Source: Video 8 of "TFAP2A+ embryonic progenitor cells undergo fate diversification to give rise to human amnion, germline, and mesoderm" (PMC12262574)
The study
The authors plate human pluripotent stem cells as single cells at low density in E8 medium, add 4% Geltrex (basement membrane extract) to the medium as an overlay, and follow the early embryonic cell types that form over three days.

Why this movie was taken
It follows living UCLA2 human embryonic stem cells carrying a TFAP2A-P2A-TdTomato reporter, so TdTomato (orange-red) reports TFAP2A expression. Only this channel is shown; cells without reporter are not visible. No inhibitor is mentioned for this experiment. Spinning disk confocal, 10x objective, merged z-stack (25 planes), one frame every 20 min. The clock reads 21:00 to 67:20 (hours:minutes), about 21 to 67 h after overlay. No scale bar. After filming, the wells were fixed and stained, for this pair of movies for the mesoderm marker GATA6.

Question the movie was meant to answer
Which cells show TFAP2A reporter signal over time, does its level change, and how do those cells behave?

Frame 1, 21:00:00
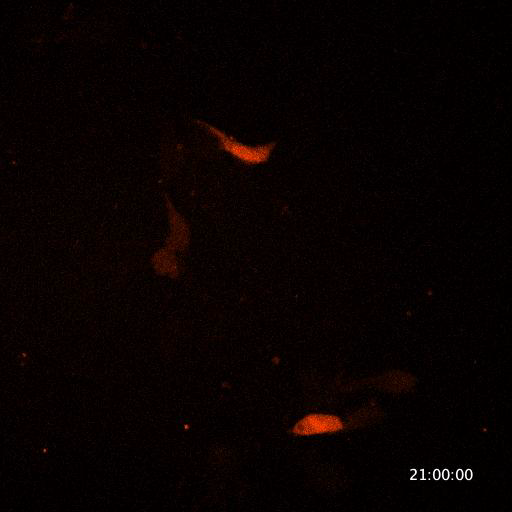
Human pluripotent stem cells normally keep an epiblast-like state in E8. Here, cells plated singly and sparsely receive soluble basement membrane extract, whose laminin, collagen IV and residual growth factors could alter adhesion, polarity and signalling. In other human stem cell models, TFAP2A rises early as cells leave pluripotency toward amnion-like fates, often downstream of BMP; it also marks progenitors that can yield germ cell-like cells, so alone it does not fix identity. The P2A sequence releases TdTomato as a separate protein made from the TFAP2A transcript. It fills the cell and shows its outline, but it probably outlasts TFAP2A itself, so signal reports accumulated expression and will lag behind shutdown.

At 21 h, a few scattered cells have already switched the reporter on, to very different levels: two are bright, while several neighbours, including a pair touching each other and cells beside the bright compact one, are barely above background. The dim cells may be starting later or expressing less. One bright cell is stretched with a long tapering process, suggesting a spread, possibly migratory cell, though a still cannot show movement. Reporter-negative cells are invisible, so the positive fraction and colony context are unknown. The movie will test whether expression spreads, persists or fades, and how these cells behave.

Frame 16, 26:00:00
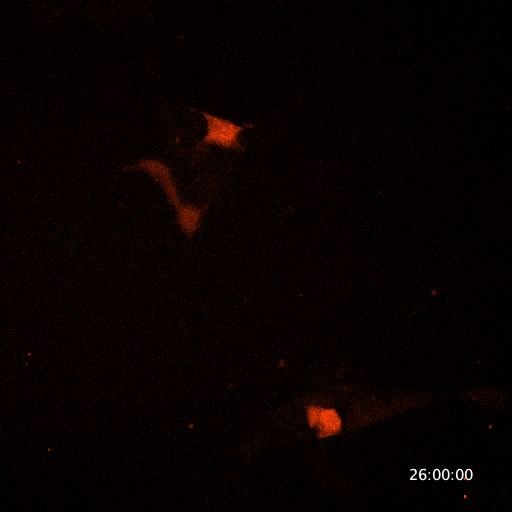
TFAP2A reporter output stays uneven over these five hours: the same two cells remain strongly positive, and no new cell joins them at that level. The dim touching pair brightens modestly, suggesting its TdTomato is still accumulating, though cell thickness also affects signal in a merged stack.

The cells' shapes and positions change more than their expression. The dim pair shifts toward the upper bright cell by roughly a cell length, staying in contact, lining up end to end and putting out a thin sideways process, as expected of adherent cells crawling by protrusion and traction. The upper bright cell holds its stretched crescent until 25 h, then becomes a compact, several-cornered cell within an hour. Its scalloped edges could reflect tension between adhesion points or unseen reporter-negative neighbours pressing on it. The lower bright cell shortens nearly in place, while faint cells around it spread into long, thin shapes; thinning can make them look dim without loss of TFAP2A. The motility looks mesenchyme-like, but shape alone does not establish EMT or fate.

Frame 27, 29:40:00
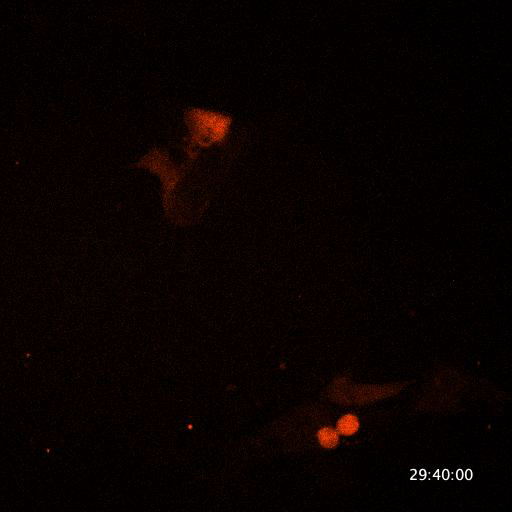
The lower TFAP2A-reporter cell divides, showing that a strongly positive cell can still cycle. It remains angular and mobile, becomes fuller by 29:00, and by 29:40 is two touching, round daughters of similar size and brightness. Spreading cells normally loosen their adhesions and stiffen their cortex to round up for mitosis; these daughters have probably just finished or nearly finished cytokinesis and have yet to respread. Each inherits a similar share of TdTomato, so the gain of a bright cell here reflects inheritance, not new activation.

The upper bright cell extends a process toward the dim pair from about 27:20, closing most of the gap, then broadens. Contact is likely but unproven. The pair shortens and flattens, and its lower cell becomes fainter, so the earlier brightening may have been thickness more than accumulation. Beside the dividing cell, a faint neighbour becomes a more distinct spindle, through contraction, added reporter or both.

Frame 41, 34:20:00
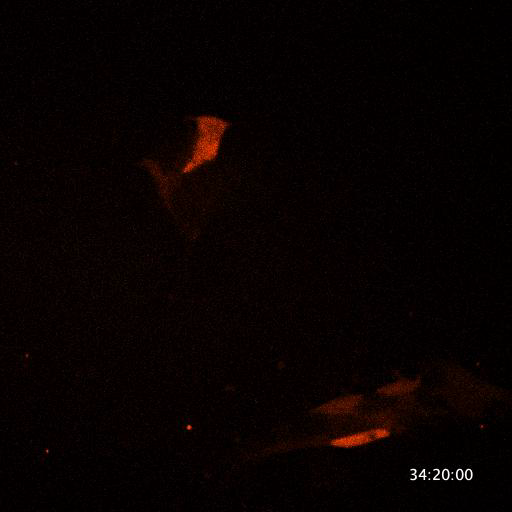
The reporter-positive cells near the earlier mitosis keep proliferating and respreading, with no clear new activation. The bright daughters separate unevenly: by 30:20 the lower one is already angular while its sister is still oval. The sister then flattens into a crescent against the spindle-shaped neighbour and by 33:40 is probably the faint cell between its neighbours, while the lower daughter contracts into a bright spindle. They looked equally bright at birth, so this rapid divergence probably reflects mostly cell thickness rather than TFAP2A change.

The spindle neighbour throws out a long, thin process at 31:20 and withdraws it by 32:00, as if probing for adhesion. It then shortens and thickens into an oval by 33:20, and at 33:40 two similar ovals lie in its place and then move apart. It very likely divided too, with the thickening as partial mitotic rounding and the two cells sharing its TdTomato.

The upper bright cell stays compact until about 32:00, then narrows and stretches toward the dim pair, its tip reaching their edge. That pair fades as it thins, so dilution by spreading and falling expression cannot be separated.

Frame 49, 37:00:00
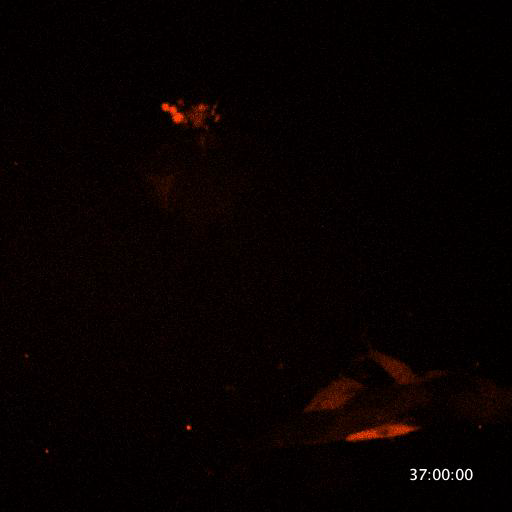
The upper TFAP2A-reporter cell dies, most likely by apoptosis. It withdraws its tail from the dim pair by 35:20, is a compact block at 35:40, buds a small bleb at 36:00, and by 36:20 is a cluster of bright beads that persists at 37:00. Apoptosis typically does this: caspases activate ROCK1, actomyosin contracts and the membrane blebs into apoptotic bodies. Retraction could also have been mitotic rounding that failed, but no daughters appear. Beads that still hold TdTomato argue against simple rupture, though no death marker is shown. The loss of this bright cell is therefore death, not TFAP2A shutdown, and one death cannot link the two. The dim pair survives, fainter still.

The lower group stays alive and motile. The bright spindle slides about half a cell length along its axis with its signal largely kept. Of the two likely sisters, one throws out branching processes by 35:20 and then elongates, while the other refills into a broad spindle, so their brightness still follows shape.

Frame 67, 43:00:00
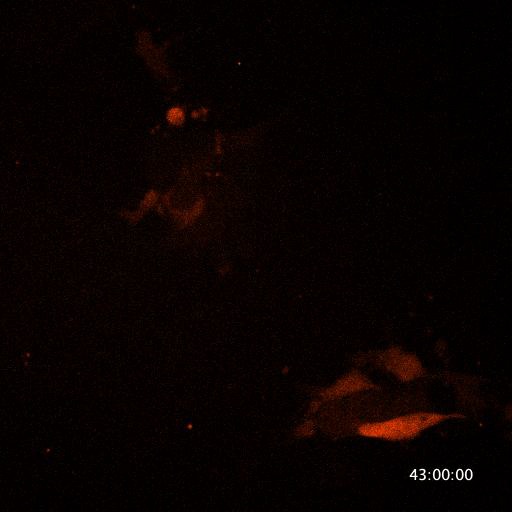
The bright TFAP2A-reporter spindle may continue to make TdTomato: from 38:00 to 43:00 it becomes longer and roughly half again as wide without dimming, so its summed signal about doubles. In a merged stack, spreading alone can raise that sum, so part of the gain may be shape. It puts out short processes at 39 to 41 h, then a long, thin one. The two likely sisters broaden and stay close, curving around a dark space that may hold a reporter-negative cell. A very flat, dim cell between them and the spindle becomes easier to see. None divides visibly.

The dead cell's beads fade by 40 h, then larger spheres appear among them, and a small angular bright body below them at 41:20 is drawn into a beaded line by 43:00; a second dying cell, swelling fragments or uptake by neighbours could explain this. A faint, elongated cell appears beside the beads at 40 h and moves away.

Nearby, a very flat cell begins to emerge from background at about 42:20 with no division there, the first real candidate for new TFAP2A activation, although a cell sliding in would look alike. The former dim pair spreads into thin, curved processes, still weakly positive.

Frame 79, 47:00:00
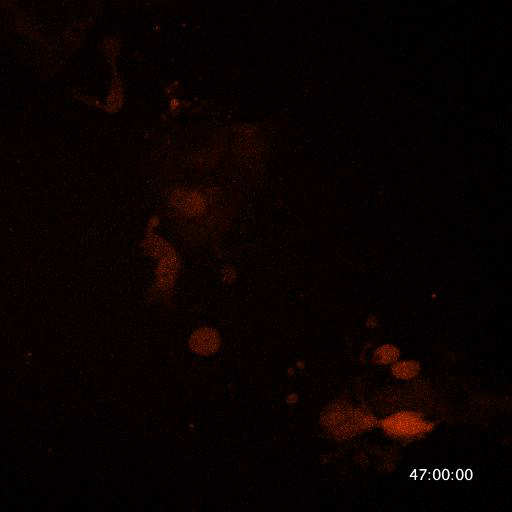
Proliferation continues: the upper of the two likely sisters in the lower group is a compact oval at 46:40 and two adjacent ovals of similar brightness at 47:00, so they probably inherited their TdTomato rather than newly activating TFAP2A. The other sister withdraws its long process, then broadens beside the bright spindle. The spindle shortens without dividing or brightening and its summed signal falls by about a third by 45:00, so much of its earlier gain followed shape.

In the upper group, the weak signal spreads with no division visible among the flat cells. The flat cell beside the old remains climbs from near background at 41:00 to clearly positive by 45:00, and other flat patches become visible around it. Newly accumulating TdTomato is the simplest reading, though arriving or thickening cells could contribute.

The former dim pair disperses, revealing at least three weakly positive cells. One leaves by 44:20, crawls several cell lengths by 45:40, turns back slightly and is a smooth disc at 47:00, probably mitotic rounding. A second, elongated cell follows. Such solitary crawling supports mesenchyme-like motility, without proving fate.

The dead cell's large sphere is gone by 44:00, probably a ruptured, detached or cleared remnant. The faint wanderer turns back past the small beads, forking at 47:00.

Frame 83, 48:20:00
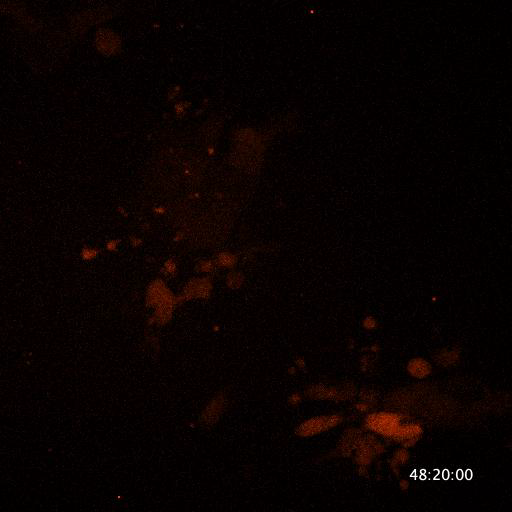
The solitary TFAP2A-reporter disc was indeed a mitotic cell: by 47:20 it has become two touching daughters of similar brightness. They then move apart, one back toward the elongated cell it had left, which it touches by 48:20, the other away as a fainter spindle. Dispersal is therefore reversible, and the fading again accompanies spreading. The faint wanderer retracts its branches and rounds into a disc by 48:20, possibly entering mitosis too.

Near the elongated cell, the neighbouring oval disappears by 47:20 while a knobbed strand appears, then breaks into a row of beads. This may be a torn trailing process or a dying cell's fragments; more beads gather nearby, but the surviving cell keeps its signal.

In the lower group, the newest daughters diverge: one spreads thin and dim, its sister stays compact and bright. The broad cell resolves into a spindle and a flatter cell, through separation of overlapping cells or an unseen division. The brightest cell stays bright but becomes notched, perhaps around an unlabelled neighbour. Small round bodies now collect beneath and around this group, and a sphere above it stays in place while the cells beside it move. They look like apoptotic bodies, so weakly positive cells are probably also being lost here.

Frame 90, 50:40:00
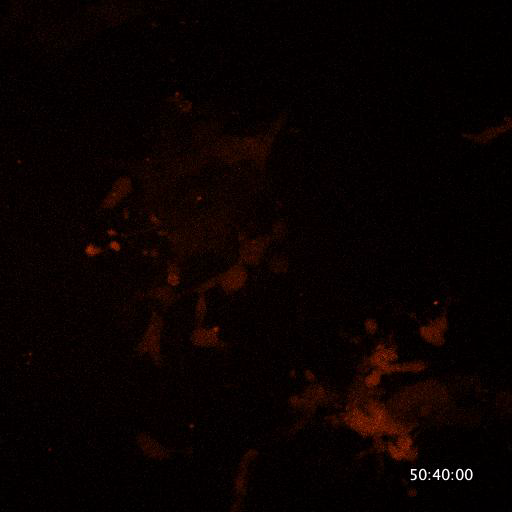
TFAP2A-reporter cells now scatter more widely while others stay clustered. In the lower group, the brightest cell rounds up at 49:00 to 49:20, probably for mitosis; by 49:40 that spot holds several overlapping bright bodies, so division is likely but daughters cannot be assigned. A bright branched cell then emerges on the group's upper side, curling and extending processes, while another stretches out as a long strand at 50:00 and has left as a spindle by 50:40.

In the upper group, a weaker cell divides more legibly: the large oval of 49:00 becomes a smooth disc at 49:20 and two touching bodies at 49:40, before the cluster breaks into several angular, tailed cells. Rounding, splitting and crawling off thus follow within about an hour. The departing daughter crawls further away, then slows. The faint wanderer's disc respreads without visible daughters and travels back past the beads, so mitosis now looks less likely. A spindle at the far edge probably migrated in.

Very flat, dim cells barely move beside them, one drawn into a sharp corner, suggesting a mix of spread and motile states; fate is unresolved.

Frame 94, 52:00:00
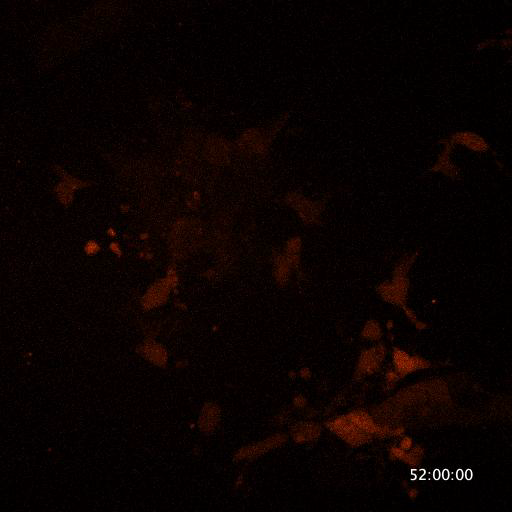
TFAP2A-reporter cells pull apart into individuals, and crawling dominates: no division is clear. In the upper group, the clustered cells join into a broad mass, stretch into an X shape at 51:40, then separate into two dim cells by 52:00. These were probably distinct cells in contact, released as traction overcame their adhesion.

In the lower group, the overlapping bright mass resolves into an arc that splits into a bright, angular cell and a dimmer neighbour, while a strongly positive cell below contracts into a compact polygon. The cell at the group's edge sends out a long process by 51:20, and its body has followed by 52:00, leaving a trailing tail: protrusion, then traction.

Movement is not steadily outward. The departed spindle now points back toward the group, and a lone oval crawls up and then reverses, so directed guidance is not evident. The faint wanderer revisits the beads, then leaves, forking again. Another cell enters at the far edge. The flat cells stay put, their signal largely unchanged.

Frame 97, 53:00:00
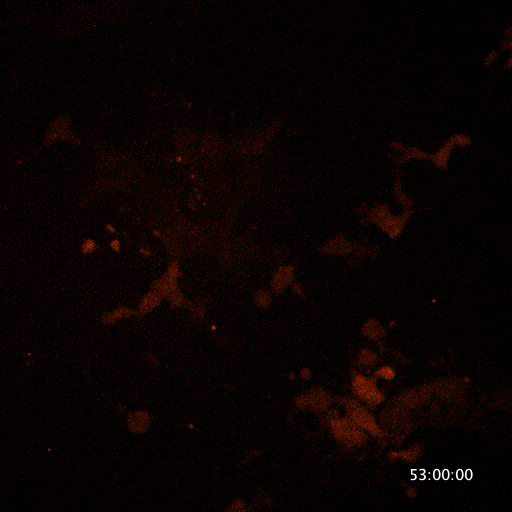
Crawling still dominates this hour, and the TFAP2A-reporter cells now meet as well as part. The branched cell above the lower group stretches into a long spindle by 52:40, and by 53:00 its body has moved about two cell lengths away, its front reaching the forked cell near the far edge. Beside the old beads, the lower of two separate cells crawls up by 52:20, and the pair becomes one branched mass, probably through contact rather than fusion.

In the lower group, the bright angular cell curls, extends along its neighbours, then folds back among them, so not every protrusion leads to exit. The polygonal cell beside it proves to be two: unequal halves show at 52:40, and by 53:00 a narrow dark cleft runs between two touching cells. No rounding precedes this, so overlapping neighbours have probably slid apart, although an earlier division is possible.

One dim cell is a disc at 52:20 but a tailed spindle at 52:40, without two clear daughters, so rounding alone does not prove mitosis. The lone oval, now well away from the group, rounds at 53:00; its outcome is open. The wanderer leaves the beads, and the departed spindle exits the field.

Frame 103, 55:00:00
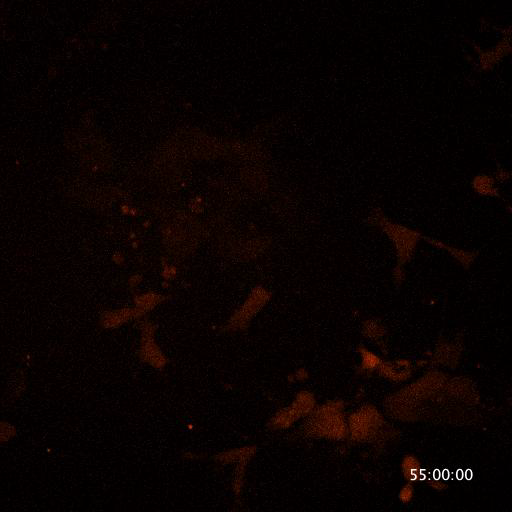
Crawling and neighbour exchange continue among the TFAP2A-reporter cells, without a general rise or fall in signal. The lone rounded cell is a spindle by 53:20, then travels about a cell length per frame to the field edge with no daughter visible, so its rounding was probably motility, not mitosis. The earlier contact near the far edge is brief: the forked cell leaves, while the long cell stretches and then pulls into a triangle with a thin process. A dim cell instead crawls back into the lower group, and the joined pair beside the beads repeatedly separates and re-meets, supporting contact over fusion.

The brightest lower-group cell contracts, extends at 54:20, then looks broken into pieces at 54:40 and perforated at 55:00. It may be wrapping unseen neighbours or starting to die. Two compact ovals just below the group may be new daughters, but a second body was already nearby.

The old beads become smaller and more scattered, probably debris breaking up or being cleared.

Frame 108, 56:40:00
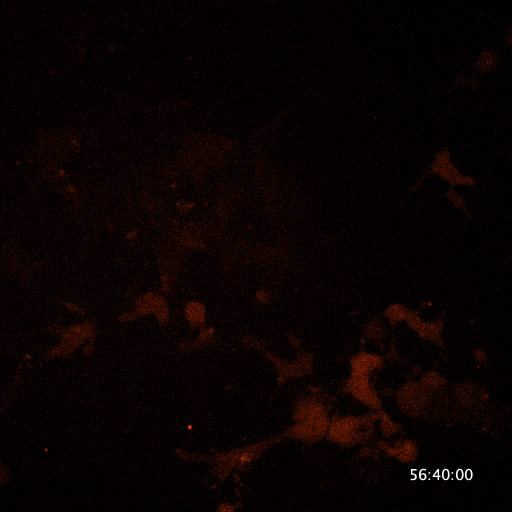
The brightest TFAP2A-reporter cell in the lower group survives: its broken look at 55:00 was reversible shape change, not death. It is a smooth curved spindle at 55:20, splits into two rounded bodies at 55:40 (possibly folded around an unlabelled neighbour), then becomes a crescent and a compact block, and by 56:40 stretches a tail down onto the cells below.

Several cells now converge on this group, reversing part of the dispersal. The triangular cell narrows and probably crawls down to its upper edge, while the solitary oval travels in along a curved path. The two ovals below form one continuous spindle and move up into the group, weakening the new-daughters reading. At its other edge an oval thins into a forked strand, and a strand links the group to the cell beyond.

A new cell appears near the flat cells at 55:40; it may have emerged from under them or split from the oval. A pair of old beads drifts together by a cell length or more, perhaps carried by an unseen cell.

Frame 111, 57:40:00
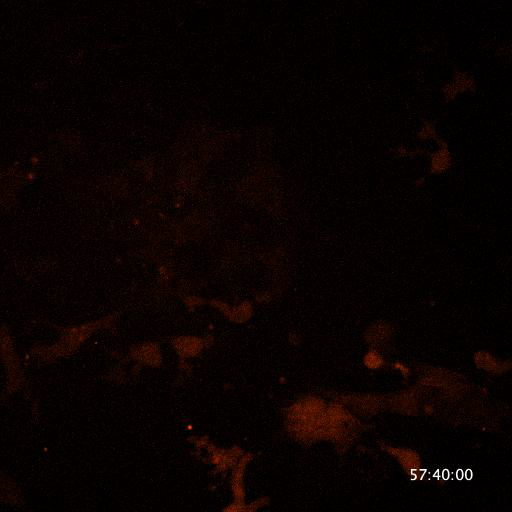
The convergence on the lower group proves temporary, and its brightest TFAP2A-reporter cell changes shape violently. By 57:00 that cell is an S-shape with its tail laid along the pair below. It detaches into a compact wedge by 57:20, and at 57:40 only a small bright sphere and a separate beaded strand lie nearby. This much loss of visible cell body could be apoptosis, but its broken look at 55:00 reversed, so a folded or very thin cell is at least as likely.

The cell that had joined the group's upper edge crawls away again, becoming a curved spindle, while the bent cell beyond stretches and reaches the field edge. The strand linking the group to its outlying neighbour breaks by 57:40, leaving that neighbour ragged, through forceful retraction or damage.

Other cells hold on: the pair below flattens together at 57:40, blurring the dark cleft that has separated its cells until 57:20, probably because their edges overlap; this is not evidence of fusion. The dim, broad cells extend a sheet-like process along them. The old beads keep moving as a pair, strengthening transport by an unseen or very dim cell.

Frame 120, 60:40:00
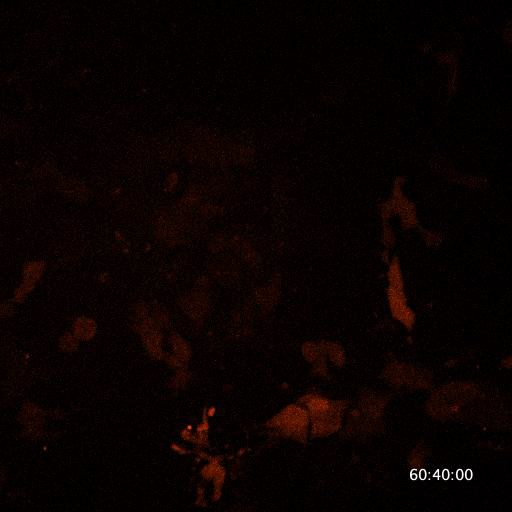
The brightest TFAP2A-reporter cell is alive and now migrates. Its small sphere and strand are replaced by a triangular body by 58:00, which curves, becomes compact with a looped process, then is a long spindle by 59:40 that crawls several cell lengths out of the lower group. By 60:40 it lies almost tip to tip with a forked cell that crawled in from the far edge. Such reversible shape changes fit forceful actomyosin contraction and re-extension.

The pair it left stays together, and the dark cleft between its cells is visible again from 58:00 and sharp by 58:40. A cleft seen before and after the blurred moment is strong evidence that they never fused. Other cells form an arch around a dark space at 59:00, perhaps an unlabelled cell mass, before one separates and rests near the pair, still deforming.

The ragged neighbour sheds or beads its branches, and these stay as a beaded scaffold while its body pulls away, so the cell has probably survived. A lone disc at 60:20 becomes two touching bodies by 60:40, probably a division, though they look unequal.

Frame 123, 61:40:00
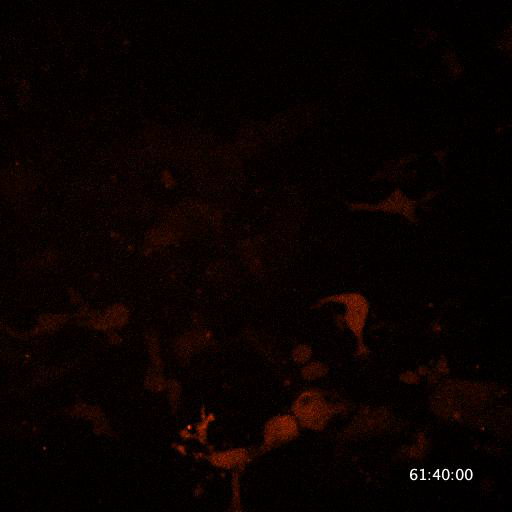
A TFAP2A-reporter cell in the lower group divides, the clearest mitosis in hours: the lobed cell above the touching pair spreads at 61:00, becomes a smooth disc by 61:20 and two smaller, equally dim discs by 61:40. Weakly positive cells therefore still cycle late in the movie.

The brightest cell reverses after its near-contact with the forked cell. It bends by 61:00, sends out several arms, and by 61:40 is a hooked cell back toward the group, while the forked cell turns sideways. Simultaneous withdrawal could be contact inhibition of locomotion, but both cells often turn spontaneously.

In the pair, one cell forms a round dark pocket at its edge, possibly a vacuole, an engulfed body or an unlabelled neighbour it is wrapping. The other reaches a compact, tailed body beside the old fragments, probably the ragged cell's survivor, although a newcomer is possible. Elsewhere the unequal doublet stretches into a long strand, leaving its division unconfirmed, and a flat cell's place now holds small clumps, through retraction or death.

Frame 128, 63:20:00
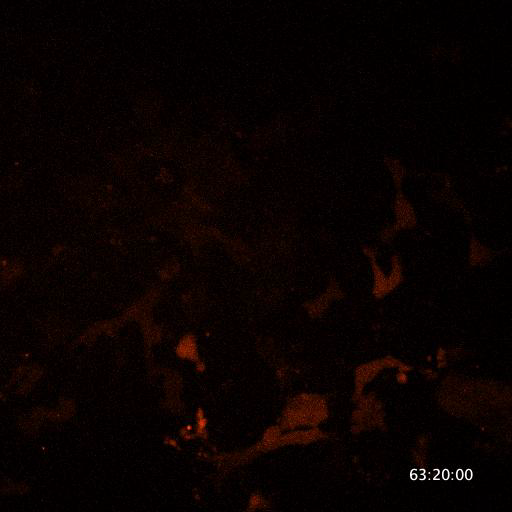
The brightest TFAP2A-reporter cell very probably divides, so strong reporter accumulation and even long migration have not taken it out of the cell cycle. It pulls in its arms by 62:00, is a smooth disc at 62:20, and by 62:40 has a smaller, dimmer body beside it, perhaps a daughter at another depth. A chain of lobes follows at 63:00, then two comparably bright cells moving apart: a U-shaped one and one arching over the dim cell below. Its turn away from the forked cell may therefore have been early mitotic retraction rather than contact inhibition.

The earlier dim daughters also separate, one spreading almost out of view. Where the flat cell gave way to clumps, these tighten by 62:20 into bright spheres that then hold their place, which favours death over retraction. Beside the old fragments, a compact cell emerges and crawls away intact, probably the ragged cell's survivor, leaving the debris behind.

In the touching pair, the dark pocket opens to the edge by 62:20 and is gone by 62:40, favouring a fold or a wrapped neighbour over a vacuole. The other cell then stretches along its underside, still separated by a dark cleft.

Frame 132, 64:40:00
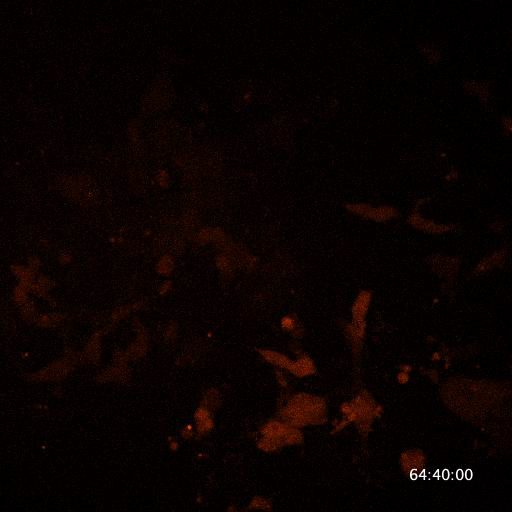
The forked TFAP2A-reporter cell divides, a well-resolved mitosis: it is a smooth disc at 63:40, two smaller, similarly bright discs at 64:00, and two separate spindles by 64:40. Its earlier sideways turn therefore need not reflect contact inhibition. Respreading within about 40 minutes shows how quickly daughters rebuild adhesions and resume migration.

The ragged cell's probable survivor crawls several cell lengths to the touching pair, stretching by 64:00, contracting to an oval, then extending again, so it is clearly viable. In the pair, the lower cell pulls in its long tail after 64:00 and becomes compact under its neighbour, as tension on a released process would produce.

The arching daughter of the brightest cell moves onto the dim cell at 63:40. By 64:00 to 64:20 that daughter is intact, while beads lie beside it where the dim cell was, so the dim cell has probably fragmented; at 64:40 cell and beads overlap as a star. The U-shaped daughter straightens and trails a long process toward them. One of the dim daughters born at 61:40 also shrinks by 63:40, and a small, brighter sphere occupies its place from 64:00, so apoptosis is likely there too. Another cell rounds at 64:40, with its outcome open.

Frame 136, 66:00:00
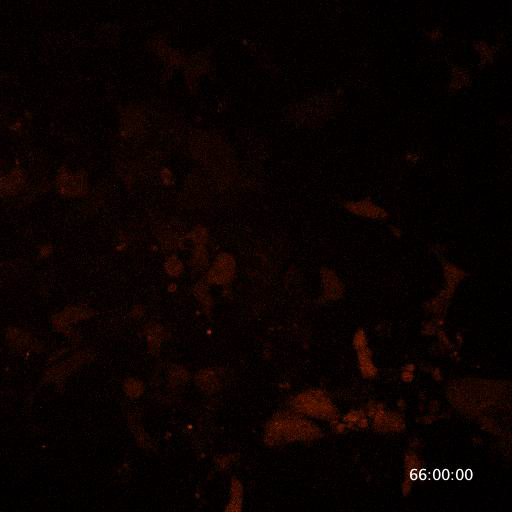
A dim TFAP2A-reporter cell, rather than a daughter of the brightest cell, has probably died in the lower group. The star-shaped body resolves by 65:00 into a cluster of beads, still present at 66:00, with an intact cell beside it. That intact cell is about one and a half times as bright as the dim cell was and follows on from the arching daughter, so the beads are more likely the dim cell's apoptotic fragments, although the two overlapped and no death marker is shown. The survivor stretches, rounds at 65:20 with a tail, and broadens again. The other daughter withdraws its trailing process, becomes Y-shaped and then contracts, also alive.

The ragged cell's survivor meets the small sphere at 65:00 and rounds into a smooth, bright disc at 65:20. It is an oval with less than half the signal at 65:40 and is lost from view by 66:00. The bright body nearby is the contracted Y-shaped cell, so detachment or death is likelier than division.

The cell rounded at 64:40 re-elongates without visible daughters. The forked cell's daughters diverge too: one stays while its sister crawls several cell lengths. The touching pair keeps its dark cleft. In the central group, a cell shows a round dark pocket at 65:40.

